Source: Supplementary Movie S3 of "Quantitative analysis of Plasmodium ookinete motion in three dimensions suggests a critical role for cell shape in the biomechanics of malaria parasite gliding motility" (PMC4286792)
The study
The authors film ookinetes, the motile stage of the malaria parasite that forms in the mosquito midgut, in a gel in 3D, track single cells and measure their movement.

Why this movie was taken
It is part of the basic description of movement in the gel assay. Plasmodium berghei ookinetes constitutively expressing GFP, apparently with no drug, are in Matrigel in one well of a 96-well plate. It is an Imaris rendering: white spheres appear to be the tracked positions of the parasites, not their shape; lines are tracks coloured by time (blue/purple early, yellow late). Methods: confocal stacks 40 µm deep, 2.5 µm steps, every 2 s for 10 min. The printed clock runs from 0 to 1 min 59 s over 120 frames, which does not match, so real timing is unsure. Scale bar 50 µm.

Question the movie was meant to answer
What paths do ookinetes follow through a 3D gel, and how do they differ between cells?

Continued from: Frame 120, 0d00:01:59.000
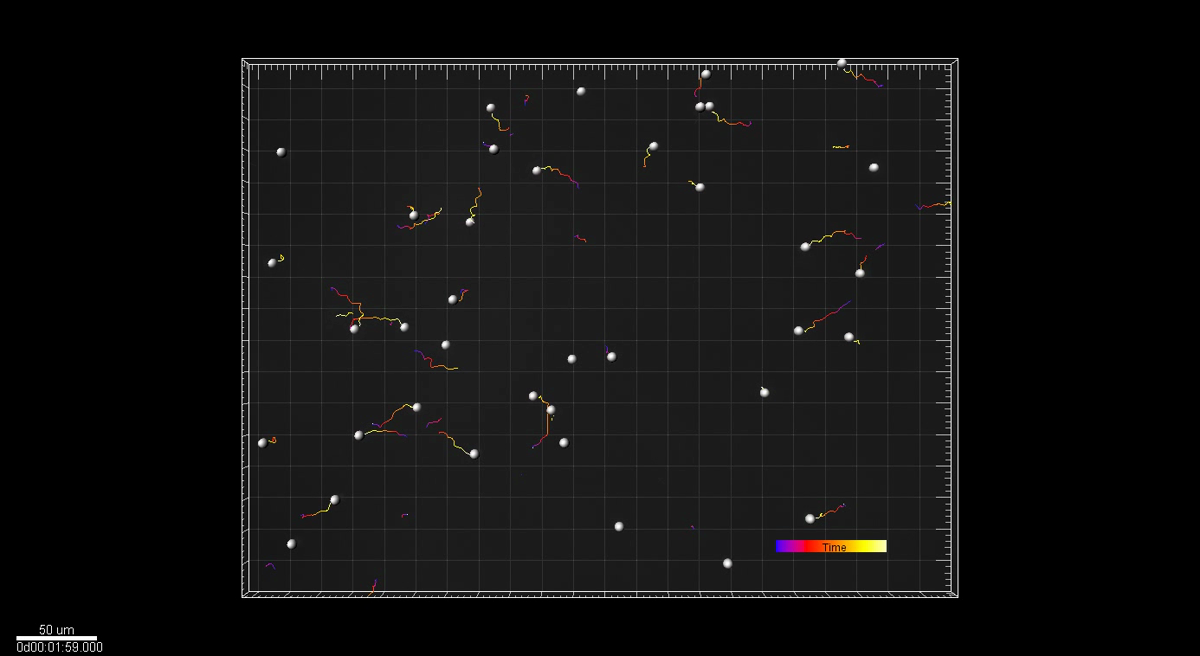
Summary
Ookinetes glide through Matrigel without cilia or crawling. Work in ookinetes and their relatives shows that an actin-myosin motor beneath the membrane draws adhesins rearward, pushing the cell forward, apical end first. Motor and adhesins are not visible here; only tracked positions are.

From 0 to 24 s on the clock, motile parasites set off in different directions, which argues against gel drift. The right-hand leader covers about 12 µm by 24 s and another 15 µm by 1:05, having slowed from about 0:50, and ends about 38 µm from its start. A lower-left pair converges, passes and is about 40 µm apart by 1:59; one of the two turns about 60° as they near. A quiet upper left-centre cell sets off around 1:00 and gains about 13 µm between 1:05 and 1:33. About six cells stay fixed throughout, so the well mixes gliding, pausing and apparently non-gliding parasites.

The leader's net speed is about 0.3 µm/s by the clock, but about 0.06 µm/s if the recording lasted 10 minutes; only the second is compatible with the 6–7 µm/min path speed measured elsewhere in Matrigel (PMC2742896, PMC3402405). Some tracks are broken, and at lower centre one joins two cells, which the unrendered GFP recording of this well shows side by side.

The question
The movie answers this partly. Motile ookinetes follow mostly persistent, bent or wavy paths, with many long runs netting about 25–38 µm. They differ in heading, pace, pausing and curvature. Comparing 0, 24 s and 1:05 shows independent headings; 1:05 to 1:33 shows a restarted cell outpacing the slowing leader; and 1:59 shows arched, straight and folded paths beside fixed cells.

The 3D shape is unresolved. Wild-type ookinetes glide helically in Matrigel in other work, attributed to the crescent shape plus a motor set at a slight angle (PMC2742896), and corkscrew motion would look wavy here. The waves, 2–3 µm across, exceed the 0.1–0.2 µm jitter of fixed cells, so localisation error is not enough, but real turning is. The leader surges and slows about every 37 frames, as an obliquely viewed helix might; most other cells show no clear rhythm. Motion in depth may pass for pausing, as probably for the leader, whose GFP image rounds up when it slows and later dims. Uncertain timing and detection gaps limit speeds and the motile fraction.

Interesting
First, parasites may switch motility on and off. The upper left-centre cell starts after long stillness, while an upper-left cell stops by about 0:30 and a central one by about 0:37, and neither moves again. Both stopped cells keep a steady, elongated GFP image, so their arrest looks real; the starter looks end-on before it leaves, so reorientation may be part of starting. Engagement of adhesion or motor, perhaps through calcium or cGMP signalling, could explain this. I am moderately sure of the changes, not the cause. Depth-resolved tracks with a calcium reporter would test it.

Second, near encounters may or may not redirect ookinetes. In the lower-left pair, one cell veers away at about 8–12 µm separation and later resumes nearly its first heading, while the other runs on. This could be deflection, or a bend like those of cells with no close neighbour. With one pair of uncertain depth my confidence is low. Turning angles against true 3D separation, at several densities, would test it.

Third, one left-centre cell turns sharply and ends at 1:59 about where a neighbour stood at time zero. It could be following shed adhesin or a softened channel, but it is much dimmer and more blurred there than the neighbour was, so it is probably at another depth and the overlap is chance. Labelling trails and comparing path overlap with randomised tracks in 3D would test it.

